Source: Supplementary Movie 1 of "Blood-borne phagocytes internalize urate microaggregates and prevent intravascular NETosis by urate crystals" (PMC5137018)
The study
When uric acid in blood is too high, it can crystallise as small round urate microaggregates (UMA, about 1 µm or less) or long needle-shaped crystals (nsMSU). The authors study how human blood cells, mainly neutrophils, respond to each form, using flow cytometry, microscopy, cell co-cultures, flow chambers and mice.

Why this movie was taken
It accompanies the tests of how healthy-donor blood phagocytes respond to added UMA. Human neutrophils are filmed together with UMA, made by grinding needle crystals, under polarized light. No fluorescent marker is described; the crystals are birefringent and appear bright (white to yellow-orange) on a dark background, while cells are faint. Single panel, 326 frames. The caption gives only the movie number; the text links it to neutrophils and UMA. Purified neutrophils are named for the matching still figure, but the exact preparation filmed is not stated, and the paper does not identify the dark ring-shaped cells in this movie. Frame interval, duration and scale are not given.

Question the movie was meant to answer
How do neutrophils and UMA behave when they are together, and does the distribution of the crystals change over time?

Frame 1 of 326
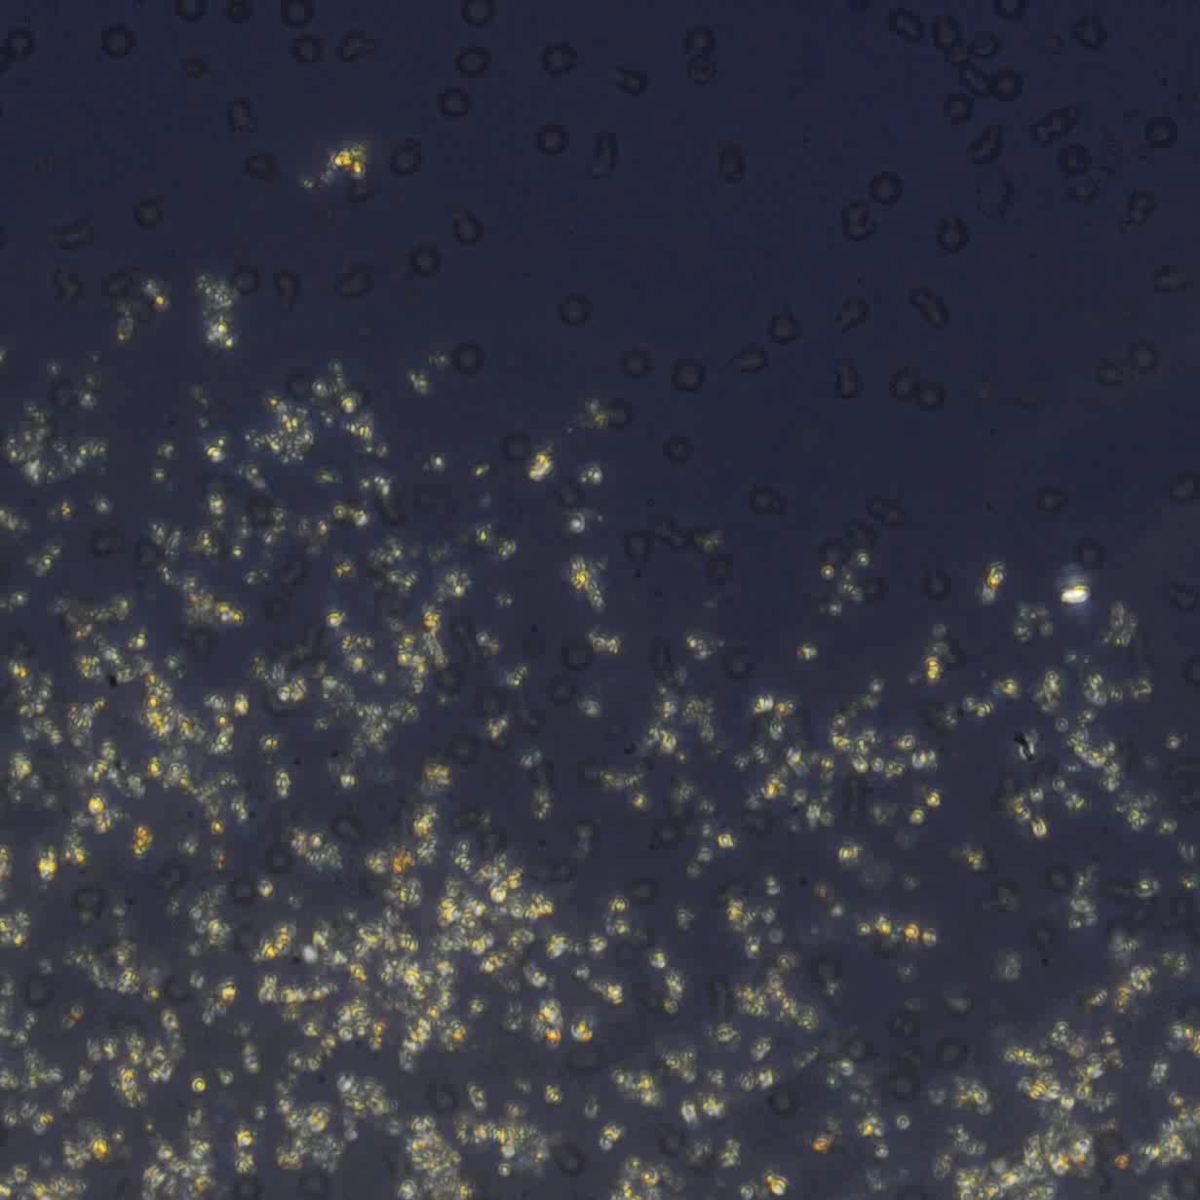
Human blood phagocytes share a chamber here with ground urate microaggregates, the small, roundish form that urate may take when it crystallises in overly uric-acid-rich blood. Ordered urate is birefringent, so each aggregate shines between polarizers, while cells, lacking such crystalline order, appear only as faint outlines. Neutrophils are known from other work to crawl over surfaces by polarizing, with a leading lamella and a trailing uropod, and to engulf micrometre-sized particles within minutes through Fc, complement and other receptors. Urate can also trigger oxidant production, degranulation and release of extracellular DNA. The movie asks whether cells leave the aggregates where they lie, or take them up, carry them and gather them.

At the start the urate is mostly dispersed, as single grains and small loose clumps that grade from a dense field to an almost crystal-free area. The cells occupy both areas, and most in the open area carry no visible urate. Many are round and ring-like and could be residual red cells; others are elongated or teardrop-shaped, which fits polarized neutrophils but also tilted or deformed red cells. Some clumps are about cell-sized and may already hide a phagocyte, but grinding and settling could clump grains too, so only movement will tell.

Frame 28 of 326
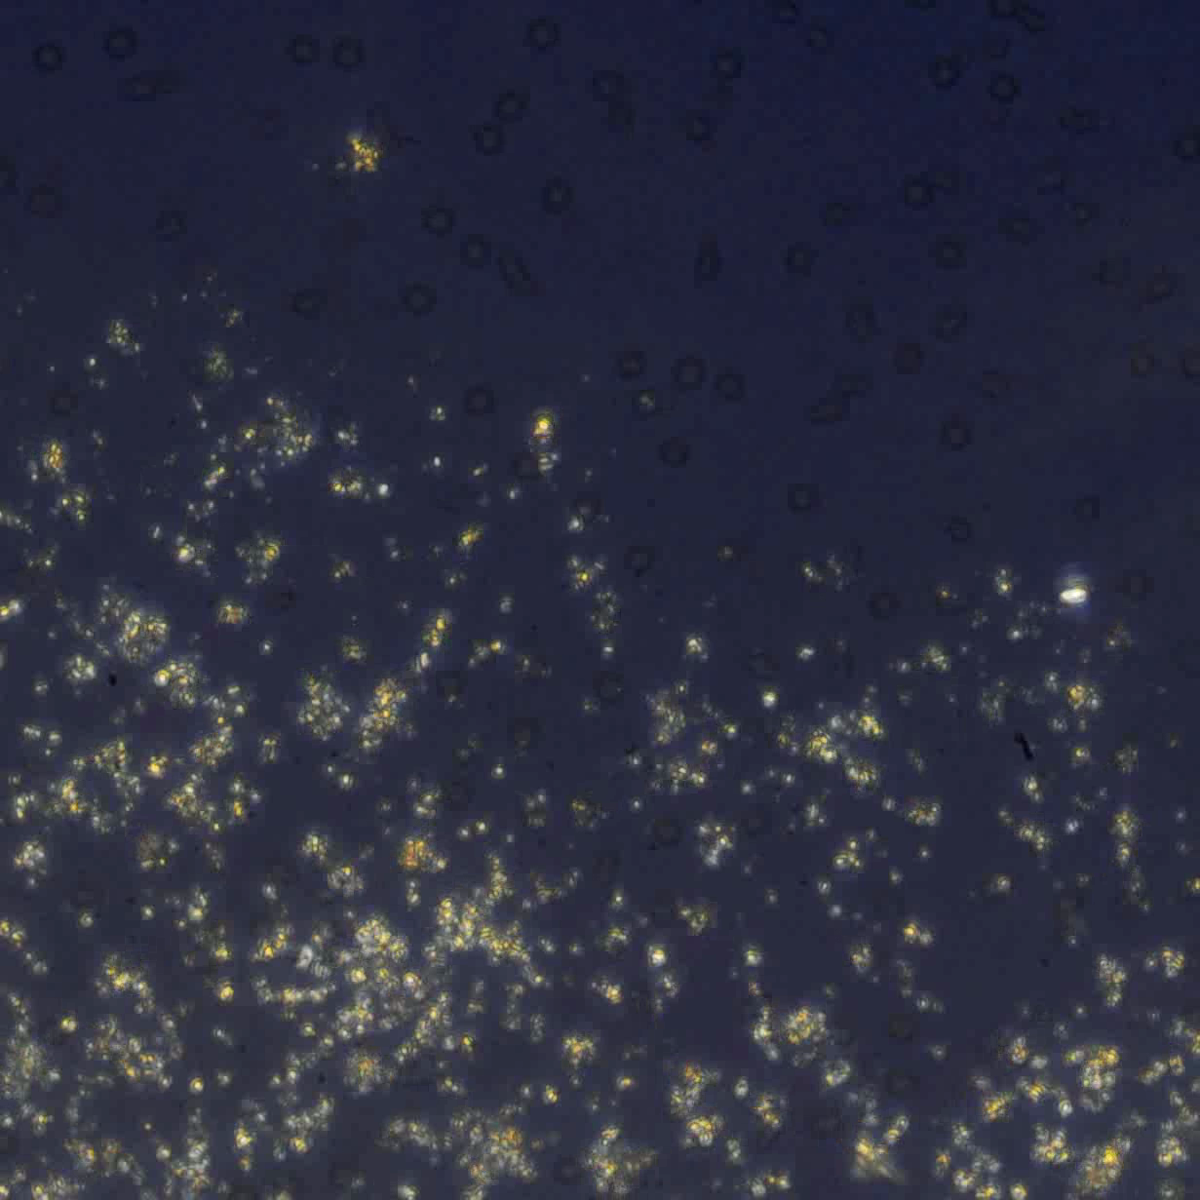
Cells that are mostly hidden are probably starting to gather the urate. In the populated area, loose grains and chains have drawn together into more compact, often roundish clusters, with wider grain-free gaps between them. The change builds gradually, and the clusters shift and change shape as it goes. Several are somewhat larger than the ring-like cells; if those rings are red cells, the clusters are about neutrophil-sized, as expected of a phagocyte loaded with grains inside or on its surface.

Bulk flow is a poor explanation, because some single grains and a short row of aggregates hold their places while neighbours rearrange. Crawling neutrophils, pulling on grains through adhesion and actin-driven protrusion, would produce such local, uneven movement. Grain-to-grain sticking could add to it. The isolated cluster in the open area has also become more compact, with only a small displacement. The ring-like cells there change position but show no obvious urate, so drifting red cells remain plausible. Internalisation cannot be separated from surface binding here.

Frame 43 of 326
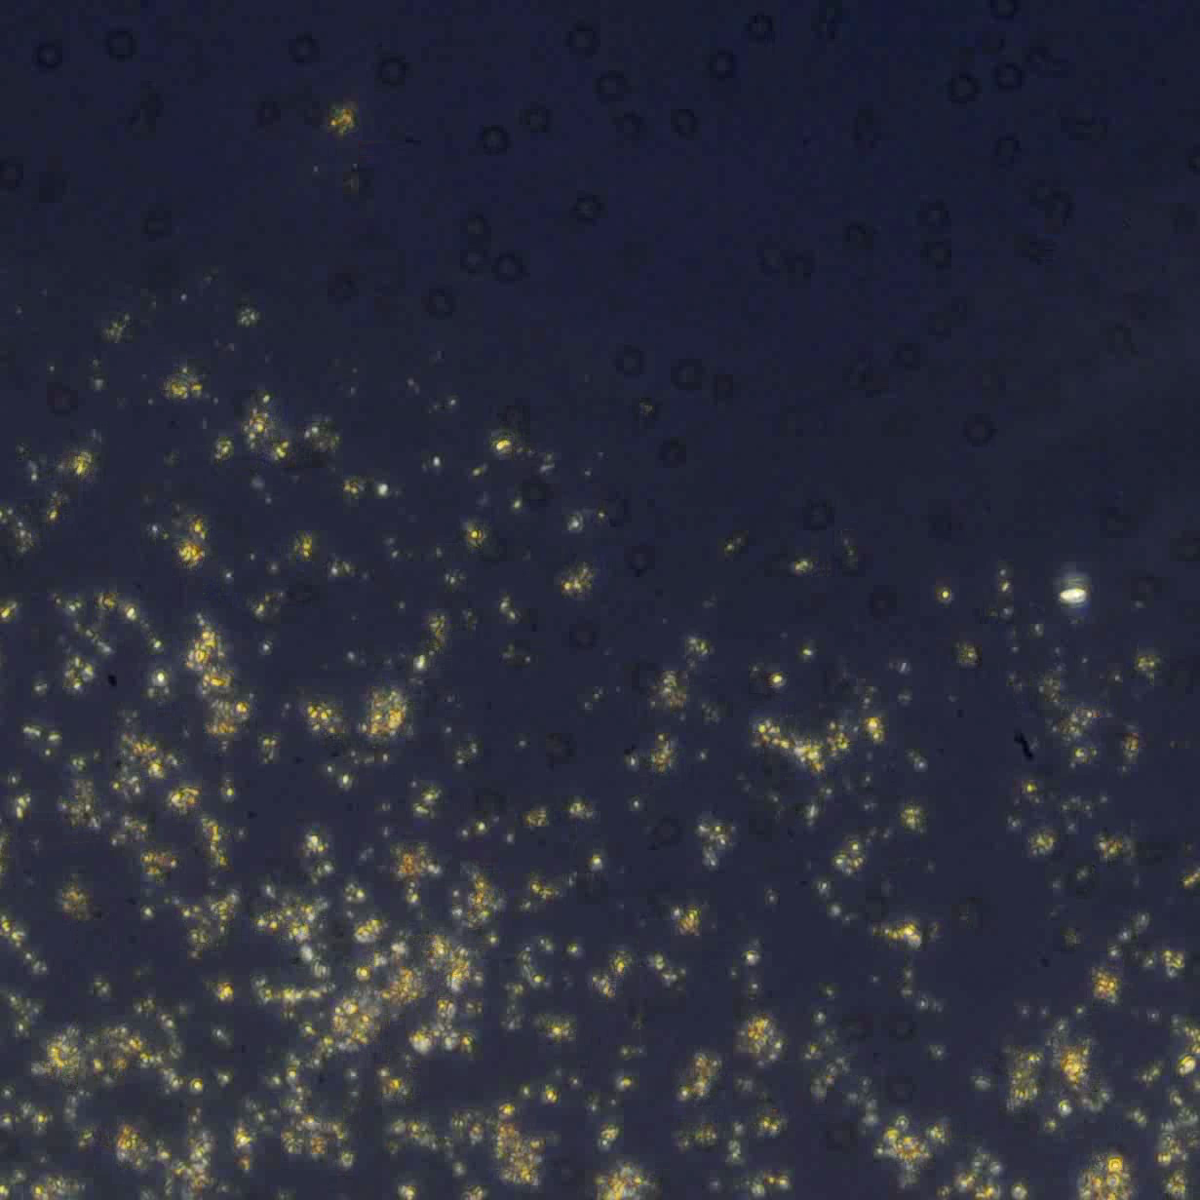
Phagocytes, still hidden beneath their urate load, are probably now carrying the aggregates as well as gathering them. The clearest case is the isolated cluster in the open area: it barely moves at first, then advances by more than a ring-cell diameter while a tiny grain beside it stays almost in place. A dim patch, perhaps a trailing cell part or a separate cell, lies behind it. This pause-and-go movement fits a crawling neutrophil better than common flow, though no lamella or uropod is resolved.

In the populated area, an elongated, chain-like cluster shortens into a compact, roundish one, as a retracting or rounding phagocyte would make it, while the nearby short row of grains again holds still. Gathering is not one-way: the large dense patch joins a neighbouring lobe, then breaks into uneven clumps. Cells may be pulling shared grains in different directions. Some ring-like cells shift and others stay, none with an obvious load, so they still look like passive red cells.

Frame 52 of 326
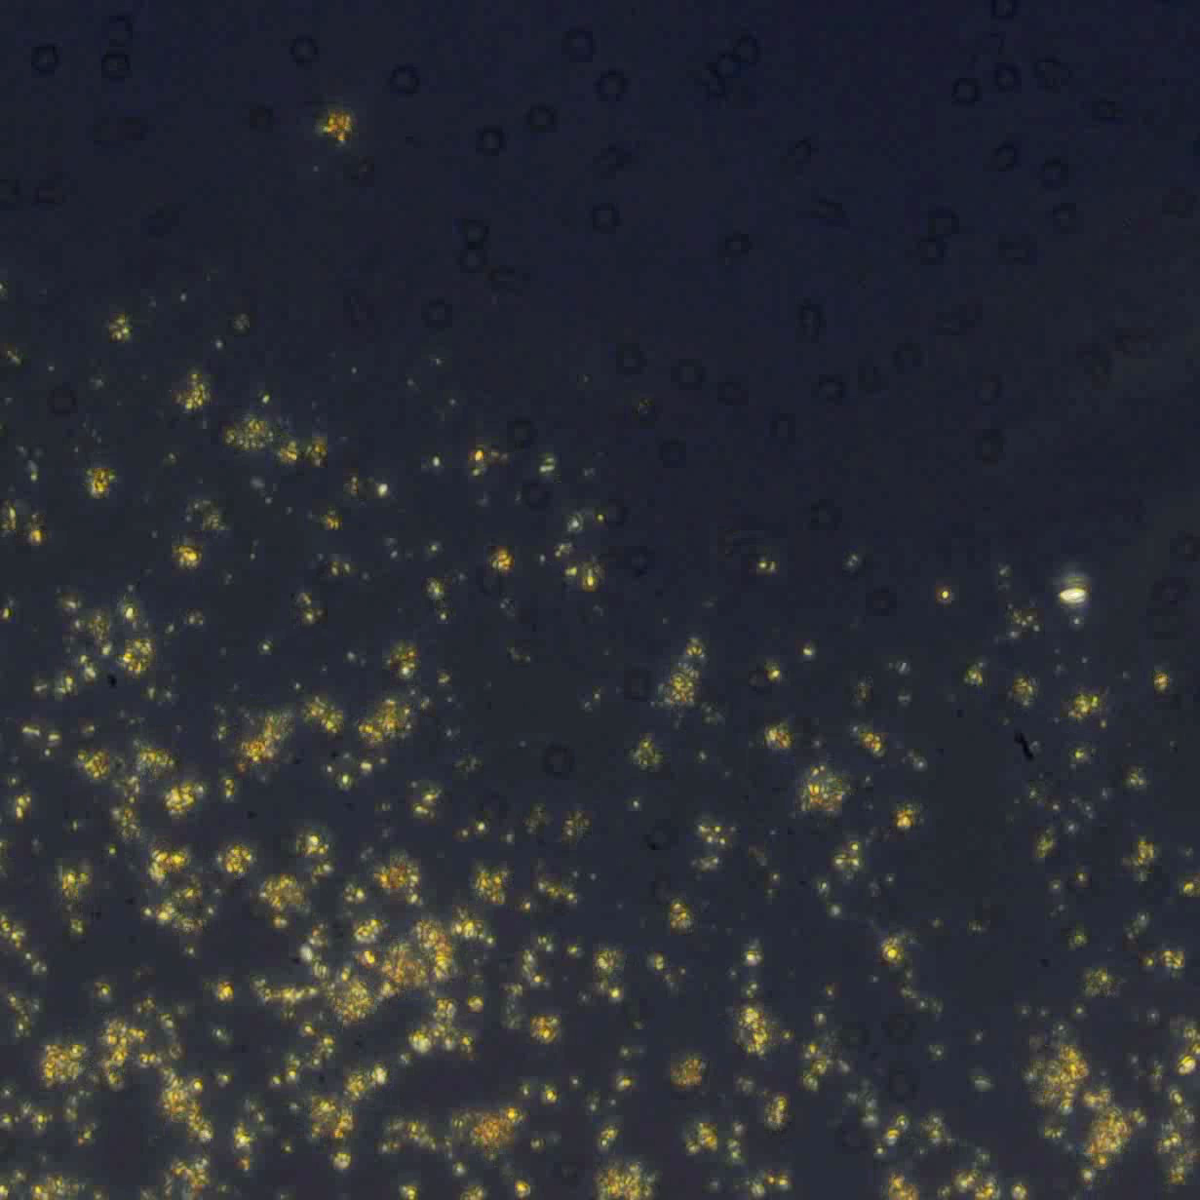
Hidden phagocytes are probably dividing and hauling shared urate here. In the densest part of the field, an upright column of aggregates splits early into two lobes that travel apart: the upper one moves away steadily by about two ring-cell diameters, while the lower makes one quick shift and then mostly stays, turning elongated. The short row of grains close by remains fixed. Such opposed, unequally timed movements fit two crawling neutrophils better than flow or grain-to-grain sticking, although neither cell body is resolved.

Elsewhere, a V-shaped chain breaks up into a large rounded cluster and smaller ones, again as though cells were drawing grains inward. The large dense patch loosens and then regroups into lobes, so gathering remains reversible. The isolated carrier has nearly paused. The late warmer tint affects the background too, so it does not show more urate. Ring-like cells still carry no obvious load.

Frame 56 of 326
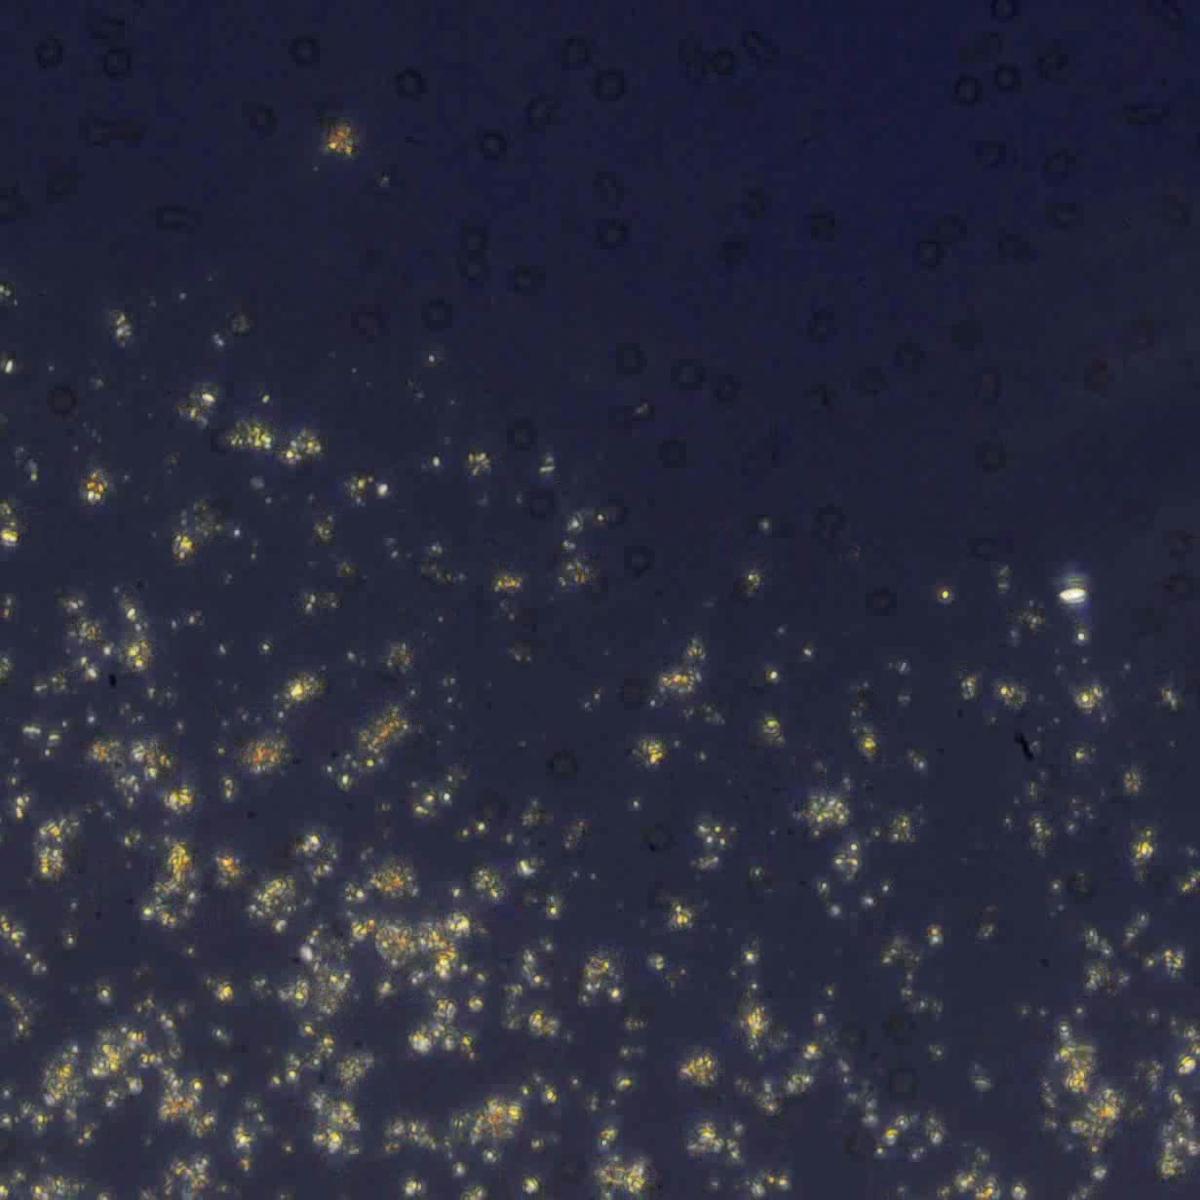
Neutrophils hidden under the grains probably keep pulling shared urate apart and reshaping their own loads. The large dense patch opens along its diagonal: its lower lobe draws away and becomes looser, while the upper lobe flattens into a row, again as if separate cells had hold of different parts. Further up, one cluster of a neighbouring pair moves off, mostly in one early step, and becomes narrower, while its partner shortens from elongated to compact. A third cluster stretches into an oblong. Lengthening and rounding side by side fits cells that polarize and retract on their own schedules, and shared flow would not produce it.

The isolated carrier ends its pause by turning back along its path, moving about half a ring-cell diameter toward a tiny grain that stays put. A reversal while that grain and several ring-like cells hold still fits a cell that steers itself; other ring-like cells drift, still without visible urate. The paler grains accompany a bluer background, so they do not show urate dissolving.

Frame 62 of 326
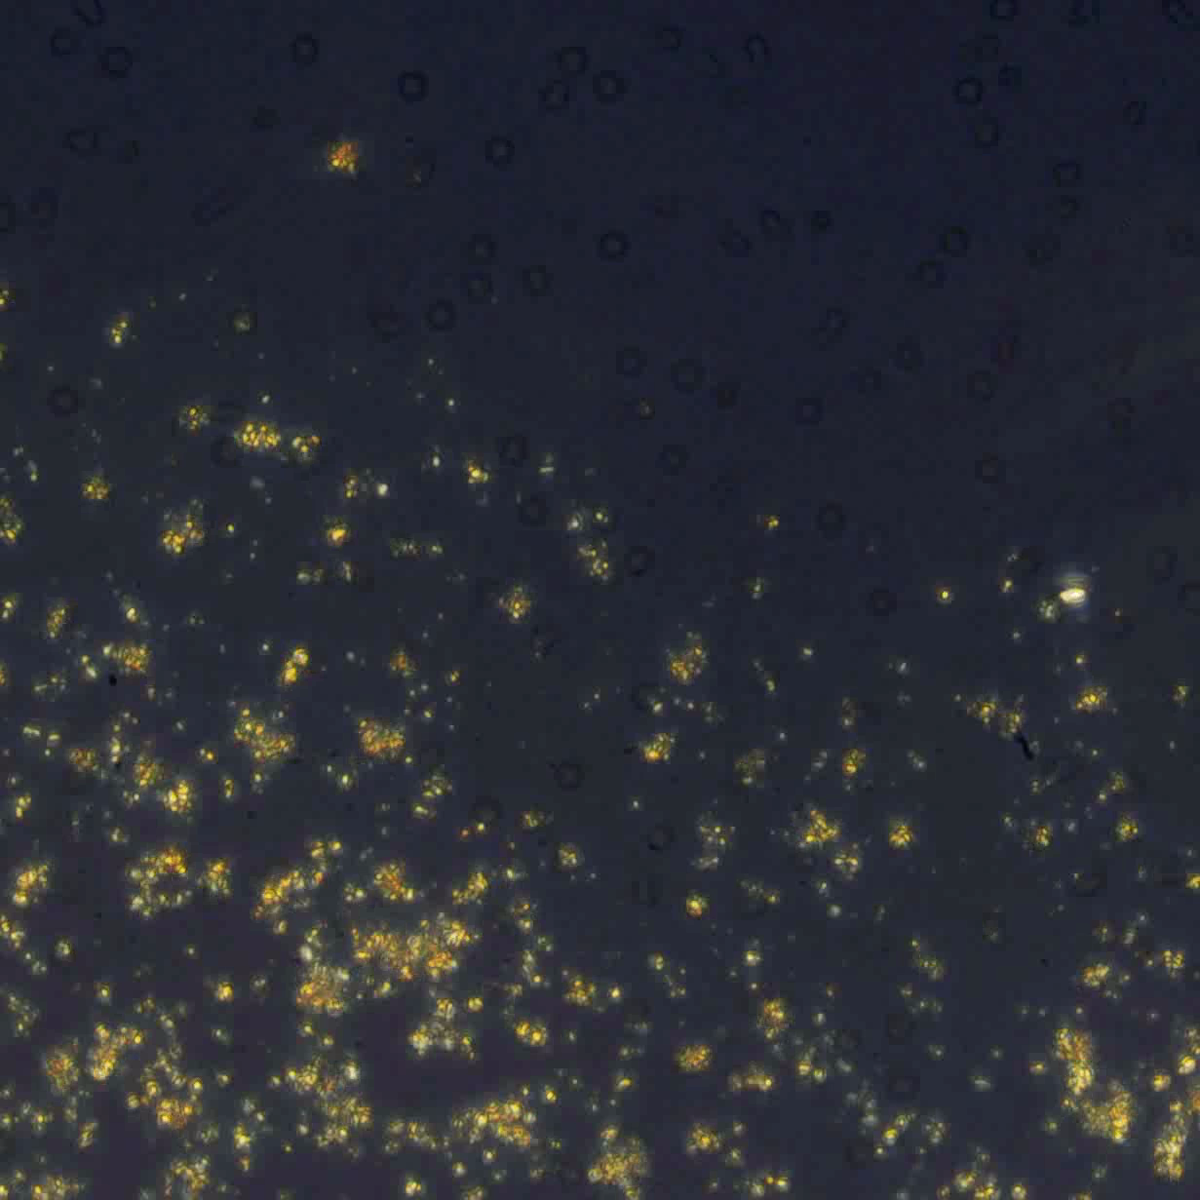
Phagocytes hidden under the urate are probably still changing shape and rearranging the grains they hold. In the dense area, the oblong cluster reported as stretching now rounds up in place over several steps, while its neighbour spreads into a wedge around the middle of the interval. Below them, a rounded cluster instead becomes elongated. Such opposite changes side by side fit cells that extend and retract independently. A nearby column opens into a loop of grains around a roughly cell-sized dark gap; this could be a cell body with urate at its surface, or simply a gap.

The loosened lower lobe of the large patch packs together again, while the upper row stays broad, so cohesion is again reversible. The isolated carrier creeps on in the same direction by about half a ring-cell diameter. A few ring-like cells overlap faint grains, but binding cannot be told from chance overlap. The sudden warmer tint also affects the background, so it does not mean more crystal.

